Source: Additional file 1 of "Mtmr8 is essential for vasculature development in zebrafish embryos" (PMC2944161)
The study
The authors inject zebrafish embryos with an antisense morpholino (MO) against mtmr8, which encodes a myotubularin-family phosphatase previously studied in muscle, and examine blood vessel development. They compare these embryos (morphants) with embryos injected with a control morpholino (Cont-MO).

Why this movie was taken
It is part of a look at blood circulation in live embryos at early stages; a companion movie covers 36 hpf. Here the trunks of two embryos at 28 hours post fertilisation (hpf) are filmed side by side in one field: Cont-MO on the left, mtmr8 morphant on the right. Anterior is up. The image is greyscale and appears to be transmitted light, with no fluorescent marker or colour code mentioned; moving blood cells are what is to be watched. The file has 240 frames of 368 by 368 pixels. Frame interval, playback speed and scale are not given, and no clock or scale bar is printed.

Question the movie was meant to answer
Is there blood cell movement in the trunk of each embryo at 28 hpf, and does it differ between control and morphant?

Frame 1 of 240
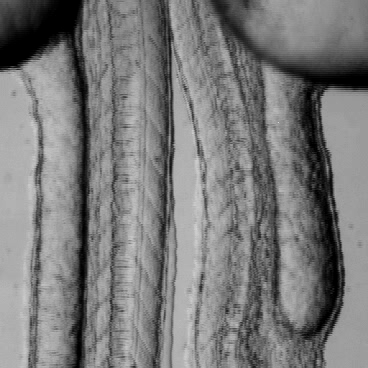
Two zebrafish trunks lie back to back at a stage when the circulation has only recently started. Normally the heart begins beating at about 24 hpf and soon drives primitive red cells, born in the intermediate cell mass, tailward through the dorsal aorta and back through the posterior cardinal vein. Both vessels run in the narrow strip between the notochord and the yolk extension. Flow needs a pumping heart, open and connected endothelial tubes, and blood cells that have entered them; the experiment asks whether losing Mtmr8 breaks this chain, though trunk flow alone will not show which link fails.

The control has well-ordered axial anatomy: its notochord is a straight rod crossed by fine transverse lines, probably the borders of its vacuolating cells, and oblique somite boundaries mark the dorsal muscle. Its yolk extension runs on past the field. The morphant's trunk is curved, its notochord and somite boundaries are harder to trace, and its yolk extension ends within view. Earlier work on mtmr8 morphants described delayed development, a shorter, curled trunk and tail and, in severe cases, U-shaped somites (PMC2656612), so altered body shape or delay is likely here, but tilt, focus and a different trunk level could contribute.

Unlabelled blood cells cannot be separated from the grainy tissue here, and one still frame cannot show flow in either embryo.

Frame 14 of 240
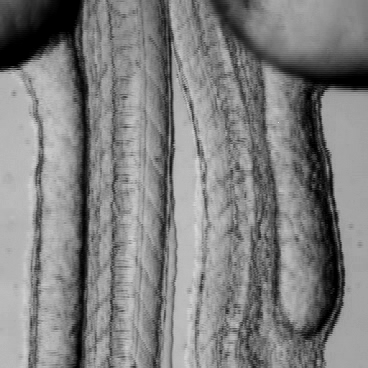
Blood cells are circulating through the control trunk. In the strip between notochord and yolk extension, the pattern travels as two streams: one beside the yolk extension moves toward the head, as expected of the posterior cardinal vein, and one against the notochord moves toward the tail, as expected of the dorsal aorta. One dark cell or small clump in the vein can be followed across frames 5 to 11, moving headward by nearly the width of the yolk extension. The notochord lines and somite boundaries stay fixed, so the embryo is not drifting. Two opposed streams mean that the heart is pumping and that both axial vessels are open.

The morphant's corresponding strip has no moving stream in either direction. A supply of cells like the control's should have shown, but a rare or faint cell could be missed. Weak heartbeat, unopened vessels or blood cells not entering circulation would all look the same here.

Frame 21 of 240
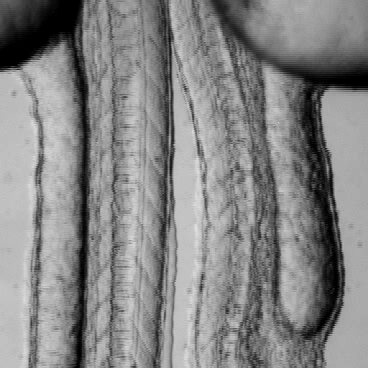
The control's circulation keeps running as two opposed streams. Cells beside the yolk extension pass headward and cells against the notochord pass tailward, so blood is evidently going out through the aorta and coming back through the cardinal vein; the connection that joins them lies farther toward the tail and out of view. The forked lines at the anterior end of the strip stay put, as do the notochord and somite borders. These lines are probably somite edges or vessel walls lying over or around the flow. A steady tissue pattern over moving cells explains why the streams are easy to overlook in still frames.

The morphant's strip keeps its coarse pattern again, with no directed movement. That strengthens the case for little or no flow, but does not distinguish empty vessels from stationary blood cells within them.

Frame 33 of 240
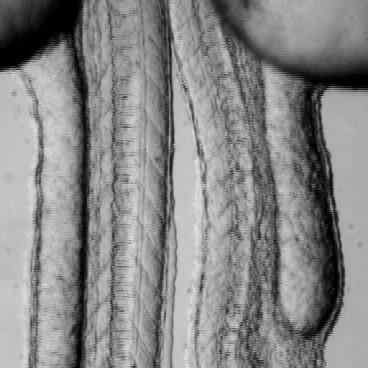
The control's circulation continues, with cells still returning headward in the vein and moving tailward in the aorta. The venous stream is easiest to see in the anterior trunk beside the yolk ball, where dark cells and clumps slide past the fixed tissue over several frames. I cannot see the strip fill and empty in a regular beat, so heart rate stays unresolved.

Neither trunk bends or twitches. Zebrafish at about this age can still make spontaneous coiling movements driven by spinal motor neurons, so these embryos are probably anaesthetised or simply resting between movements. The quiet muscle makes it unlikely that body contractions are stirring the control's blood, and leaves cardiac pumping as the likely driver.

The morphant's axial strip again keeps its coarse pattern, without a moving stream. This adds observation time to the case for absent or sparse flow, but does not identify whether heart, vessels or blood supply is at fault.

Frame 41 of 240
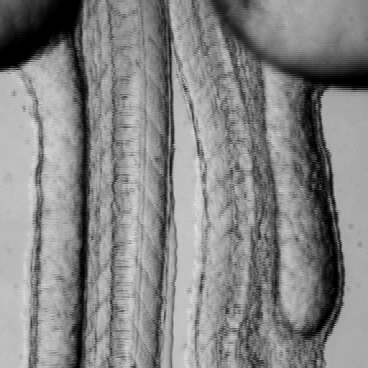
The control's circulation continues unchanged in direction. Venous cells move more slowly as they near the yolk ball: they advance roughly two thirds of the yolk extension's width per frame in mid-trunk, but only about a quarter of it farther forward. If the same blood passes both places, the vein is probably wider anteriorly, since a wider lumen carries the same volume at lower speed.

A small speck also drifts through the medium along the ventral skin of the control's yolk extension, just outside the body outline. It is probably loose material and should not be counted as a blood cell, since the axial vessels lie on the opposite, dorsal side of the yolk extension.

The morphant's axial strip keeps its coarse pattern and shows no stream. Absent or sparse flow remains the better reading, though darker, overlapping tissue could conceal rare or low-contrast cells.

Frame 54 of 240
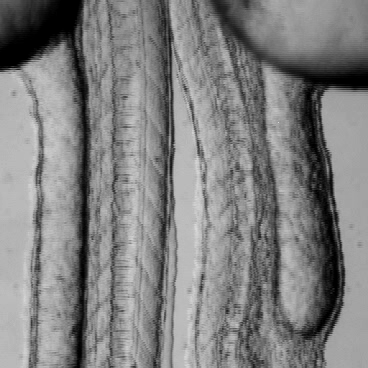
Neither embryo's circulation changes state over this interval. In the control, cells still pass tailward along the aorta and headward along the vein, while the forked lines, notochord borders and somite boundaries hold. The venous stream is harder to pick out than before, so fewer or fainter cells are probably passing. At about this age many primitive red cells are normally still leaving the intermediate cell mass, so a young circulation carries few cells and their supply can be patchy; a thin stream does not by itself mean a weaker heart.

The speck beside the control's ventral skin has left, with no path along a vessel, which supports its being loose material in the medium.

The morphant's axial strip keeps its coarse pattern, without cell passage. Sparse or absent flow remains likely, but plasma moving without cells would be invisible here, so stillness cannot show that its vessels are closed.

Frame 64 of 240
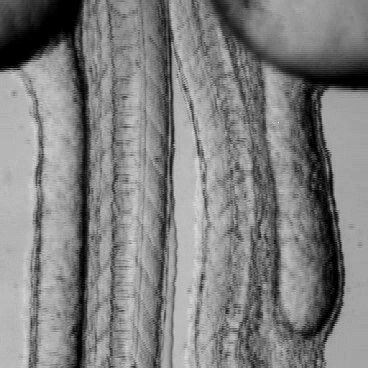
The control's blood flow stays confined to the two axial vessels: cells move tailward against the notochord and headward beside the yolk extension, while the forked lines and the notochord's transverse lines hold.

No moving cells appear along the control's somite boundaries. Intersegmental vessels normally sprout from the dorsal aorta along these boundaries (PMC8977097), and at about this age most do not yet carry blood cells. Their quietness is therefore expected, and the comparison at this stage rests on the aorta and cardinal vein.

The morphant's axial strip again keeps its coarse pattern with no convincing cell passage. Sparse or absent cell flow remains likely, with the cause unresolved.

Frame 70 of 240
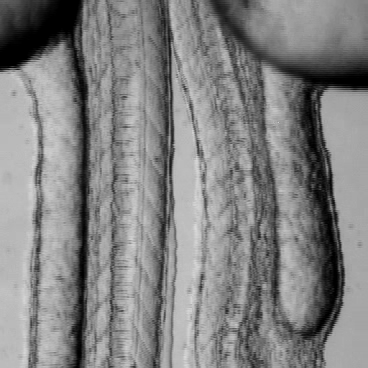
The control's aorta carries cells tailward clearly in this short interval. They advance about a full yolk-extension width from one frame to the next, faster than the cells returning in the vein. Arterial blood normally moves faster than venous blood, and such jumps explain why a single aortic cell cannot be followed by eye. The avascular yolk extension flickers too, but its flicker has no direction, so it does not account for these streams.

The borders of the control's vessel strip do not visibly widen and narrow. That says little about the heart, because a newly started embryonic heart normally generates low pressure and would probably stretch the aortic wall too little to see here.

The morphant's axial strip again keeps its pattern, with no stream in either direction, which fits sparse or absent cell flow.

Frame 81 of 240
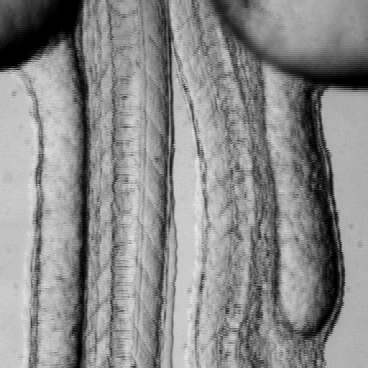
The control's circulation keeps delivering cells tailward in the aorta and returning them headward in the vein, with no change of state. The notochord's equally fine transverse lines and the forked lines hold beside the moving cells.

The morphant's axial strip keeps its coarse pattern, and so does the grainy tissue just behind the end of its yolk extension. Primitive blood cells normally lie near there, in the posterior intermediate cell mass and the blood island forming from it, before they join the circulation. If the morphant's cells were made but not carried away, they could remain there, but I cannot tell blood cells from surrounding tissue. The stillness therefore does not separate missing blood cells from cells that are present but not circulating.

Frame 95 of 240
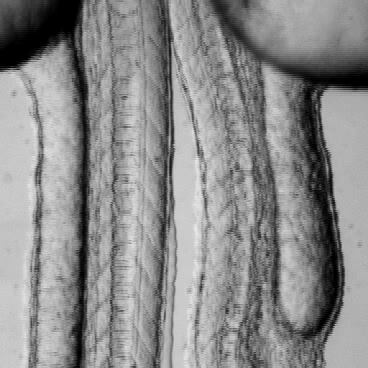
The control's aorta still carries cells tailward, while its venous return is harder to detect in this interval, though any movement there is still headward. The most likely reason is that fewer or fainter cells are passing through the focal plane, since blood leaving by the aorta must return. A slowing or leak would need longer observation to argue.

One small dark, rounded body at the dorsal edge of the control's yolk extension stays in place throughout. It is therefore not a freely circulating cell; it could be a resident cell, a yolk inclusion or debris on the skin.

The morphant's axial strip again keeps its coarse pattern, including where it bends past the end of the yolk extension, with no convincing cell passage. This fits sparse or absent cell flow without identifying a cause.

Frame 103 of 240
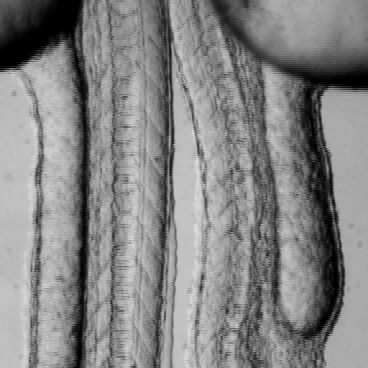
The control's circulation continues in both axial vessels. The two bands match the normal layout, with the aorta against the notochord and the cardinal vein nearer the yolk, carrying blood in opposite directions, so blood is both leaving and returning through the trunk. Yolk extension, muscle and the surrounding medium also brighten and dim together. That points to illumination or exposure rather than vessels filling with blood, and it cannot produce two opposed directions.

The morphant's axial strip brightens and dims with everything else but shows no directed movement. Sparse or absent cell flow still fits, with the cause unresolved.

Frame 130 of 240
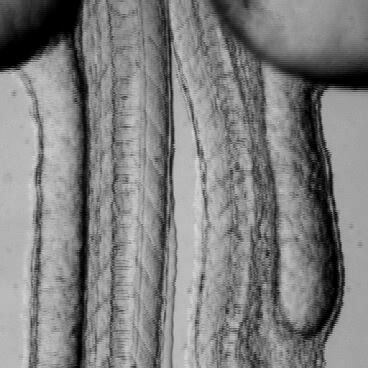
The control's circulation runs steadily through this longer interval, with cells moving tailward in the aorta and headward in the vein. Primitive red cells at about this age are normally still round and only beginning to accumulate haemoglobin. They therefore absorb little light and are easy to lose against grainy tissue in any one frame, even in a working circulation.

In the morphant, a small dark spot lies within the axial strip, beside the posterior part of the yolk extension. It has been there since the start, stands out most clearly about now, and keeps its position. A cell carried by blood would move on, so this is not evidence of flow. It could be a stalled blood cell or a fixed tissue cell, and its darkening may be only a contrast change. The surrounding strip keeps its coarse pattern, which still fits sparse or absent cell flow without identifying the cause.

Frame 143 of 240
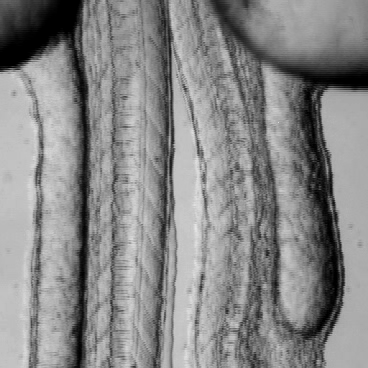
A cluster of dark blood cells passes headward through the control's anterior cardinal vein in frames 131 to 136, covering a little more than the yolk extension's width while the tissue around it stays still. Cells normally arrive in uneven groups in a young circulation, so such a cluster makes the venous return visible by eye. The aorta goes on carrying cells tailward.

In the morphant, the dark spot in the axial strip beside the posterior yolk extension persists in the same place, so it was not a passing cell. Blood cells stalled in a vessel that still receives heartbeat pressure often rock back and forth. This spot shows no such rocking, which favours a fixed tissue cell or a cell in a segment without pulsatile pressure, although very small movements would be lost at this resolution. The rest of the strip keeps its coarse pattern, compatible with sparse or absent cell flow, and does not tell a weak heart from closed vessels or missing blood cells.

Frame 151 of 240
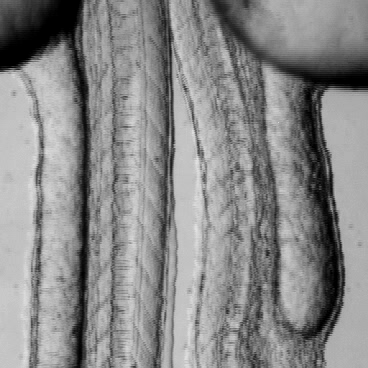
Blood keeps moving through the control's trunk. A small cluster of dark specks in the vessel strip, about midway along the visible trunk, grows stronger and weaker while the notochord's transverse lines and the somite boundaries hold. It lies where cells stream along the axial vessels, so cells crossing over or under fixed tissue are the likely cause. The avascular yolk extension beside it also flickers, but without any direction.

The morphant's dark spot beside the posterior yolk extension again neither moves nor rocks, and the strip around it keeps its coarse pattern. This still fits a fixed cell and sparse or absent blood cell flow. Because control flow is visible under the same light and focus, the morphant's stillness is a real difference between these two embryos, although one pair cannot tie it to losing Mtmr8.

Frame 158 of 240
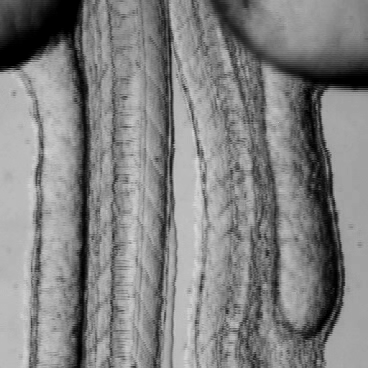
The control's circulation continues, with venous cells moving headward and aortic cells tailward past unmoving somite and notochord borders.

In the morphant, the axial strip beside the yolk extension stays fixed even at fine detail: the dark spot neither moves nor rocks, and the wavy lines bounding a small paler patch just anterior to it keep their shape. These lines could be vessel walls, pronephric duct or other tissue borders, since the paired ducts normally run close to the cardinal vein. No cell is seen crossing the patch, so it offers no evidence of an open, perfused lumen. Sparse or absent cell flow still fits, with the cause unresolved, and the contrast with the moving control is plain.

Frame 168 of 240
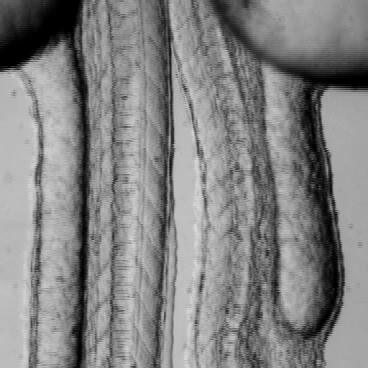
The control's blood keeps moving in opposite directions through aorta and vein, while the forked lines, the notochord's transverse lines and the rounded body at the yolk extension's dorsal edge all hold.

In the morphant, the dark spot beside the posterior yolk extension stays in place, and the strip around it keeps its coarse pattern. Sparse or absent cell flow still fits. Neither trunk contracts, so muscle movement is neither masking nor mimicking flow in either embryo. The remaining limit is on the morphant side: unlabelled blood cells stand out poorly from its darker tissue, so a rare or faint cell could pass unnoticed, but a stream like the control's should not.

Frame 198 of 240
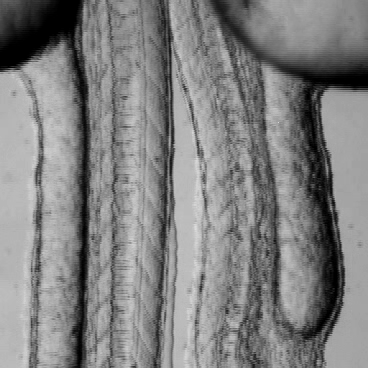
The control's circulation is steady over this longer interval: venous cells keep the same headward pace as at the start, and aortic cells keep moving tailward. The forked lines, the notochord's transverse lines and the rounded body at the yolk extension's dorsal edge hold, so somite and vessel-wall texture lies fixed over or around the moving blood. A constant pace suggests that cardiac output is not failing while the embryo is filmed.

In the morphant, the dark spot beside the posterior yolk extension neither moves nor visibly grows. If it were a cell lodged in a vessel still receiving blood, others would probably collect against it. The lack of accumulation therefore favours a fixed tissue cell, or a segment reached by few or no circulating cells. It does not tell weak pumping from closed vessels or missing blood cells.

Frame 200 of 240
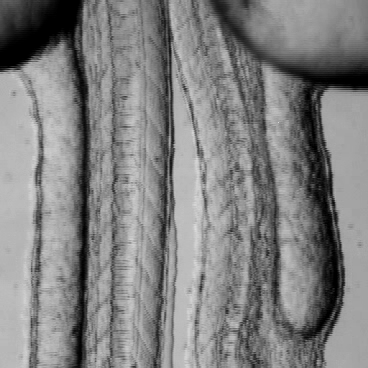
Control cells move between consecutive frames here. From frame 199 to 200, dark spots in the mid-trunk vein reappear headward by roughly two thirds of the yolk extension's width, and spots against the notochord shift tailward by a similar distance in the aorta. The match between spots is only probable for any one cell, because cells jump about as far as their own spacing. The opposed directions in neighbouring bands are nevertheless what blood leaving by the artery and returning by the vein would produce, and the forked lines and the notochord's transverse lines stay fixed.

The morphant's axial strip, including the dark spot beside the posterior yolk extension, keeps its pattern. This is compatible with sparse or absent cell flow, but so short an interval adds little on its own.

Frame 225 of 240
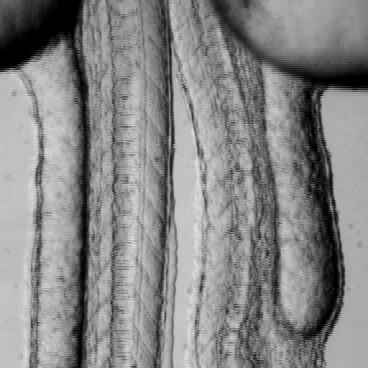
The control's circulation continues, tailward in the aorta and headward in the vein, past fixed forked lines, notochord lines and the rounded body at the yolk extension's dorsal edge.

The morphant's axial strip, including the dark spot beside the posterior yolk extension, keeps its pattern, which still fits sparse or absent cell flow.

Neither trunk has visibly lengthened or straightened during the movie, so it probably covers too little time for development to advance noticeably. Even if the morphant truly lacks moving blood cells here, this recording could not separate a late start of circulation from a lasting failure. A later stage, such as the companion 36 hpf movie, is needed for that.

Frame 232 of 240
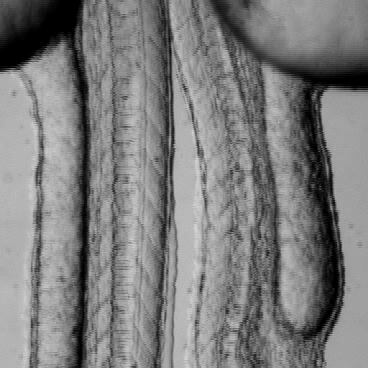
The control's aorta carries cells tailward clearly in this interval, and the vein beside the anterior yolk extension returns them headward, while the forked lines and the notochord's transverse lines hold. The directions of both streams have stayed the same since the movie began.

The morphant's axial strip keeps its coarse pattern, with no convincing cell passage, which still fits sparse or absent cell flow. Even a true absence would not by itself mean that the vessels failed to form: in other zebrafish work, embryos whose heart function was abolished by tnnt2a knockdown still grew most of their intersegmental vessels (PMC8977097), which sprout from the aorta. Separating a vessel defect from a pumping defect would need the heartbeat and a labelled endothelium, neither of which is visible here.

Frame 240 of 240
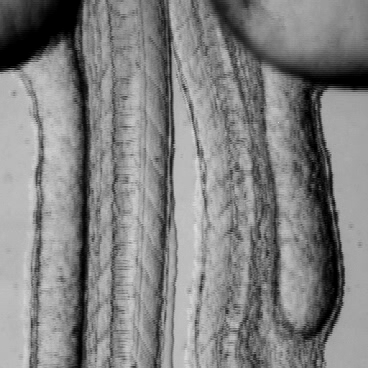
The control's circulation is still moving cells through the trunk as the movie ends, tailward in the aorta and headward in the vein. Dark cells pass through the broad anterior part of the vein, while the forked lines, the notochord's transverse lines and the spot within the notochord persist. Blood crossing fixed tissue makes those lines seem to fade and re-form.

The morphant's axial strip, including the dark spot beside the posterior yolk extension, keeps its pattern. Across the movie it shows no stream of blood cells in either direction, so these two embryos differ: the control has an active two-way trunk circulation and the morphant has absent or very sparse cell flow. A delayed or weak heartbeat, closed vessels, or blood cells that never entered circulation would all still explain it.

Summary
At 28 hpf a zebrafish heart normally drives primitive red cells tailward through the dorsal aorta and back through the posterior cardinal vein, both lying between notochord and yolk extension. Trunk flow needs a beating heart, open connected vessels and blood cells released into them.

The control has this circulation throughout (frames 1–240). Cells beside the yolk extension move headward, as in the vein, and cells against the notochord move tailward, as in the aorta, while notochord lines and somite boundaries stay fixed. Venous cells advance about two thirds of the yolk extension's width per frame in mid-trunk and about a quarter near the yolk ball; aortic cells advance about one width. The venous pace near the yolk ball is steady from start to end. Single cells or clusters can be followed in the vein (frames 5–11 and 131–136). Intersegmental positions show no flow.

The morphant's strip shows no stream in either direction from frame 1 to 240. A dark spot within it is present from the start, clearest around frames 110–140, and does not move. Neither trunk twitches, lengthens or straightens. Without a frame interval, speeds cannot be given per second, and no heartbeat rhythm was resolved.

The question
The movie answers it. Blood cells move in the control trunk, in opposite directions in two neighbouring bands, which flicker or drift cannot produce. No directed cell movement is detectable in the morphant, so the two embryos differ. A supply of cells like the control's would have been seen in the morphant; rare or faint cells, or plasma alone, could be missed, so its flow is absent or very sparse rather than proven zero. The companion 36 hpf movie shows the same contrast, with strong change in two control bands and none above background in the morphant, so the failure is not just a delay of a few hours if those embryos are comparable. One embryo per condition cannot show that Mtmr8 loss is the cause, nor whether heart, vessels or blood supply is at fault.

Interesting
1. The control's venous cells slow as they approach the yolk ball (whole movie). The vein is probably wider there, though a change in the depth in focus could contribute. I am sure of the slowing in the focal plane and only moderately sure of the cause. Labelled endothelium with confocal sections would give lumen area, and area times speed should then stay constant.

2. The morphant's heart may not be the missing link: in the companion 48 hpf movie a morphant's heart region still moves rhythmically. That is a different stage and perhaps a different embryo, so confidence is low for 28 hpf. mtmr8 is expressed in the vasculature at 24 hpf (PMC2656612), so a vessel defect is plausible. Filming heart and trunk together at 28 hpf, with kdrl:GFP endothelium, gata1:DsRed blood cells and injected tracer, would separate pumping, lumen and blood supply.

3. The morphant's trunk is curved, and its notochord and somite boundaries are harder to trace. Earlier work found delayed development and shorter, curled trunks in mtmr8 morphants (PMC2656612), and somite shape changes help axial vessels to form in zebrafish (PMC8863375), so the flow defect could be partly secondary to the axial tissue. Confidence is low, since tilt and trunk level differ. Stage-matched embryos, somite counts, and mtmr8 restored only in endothelium or only in muscle would test this.

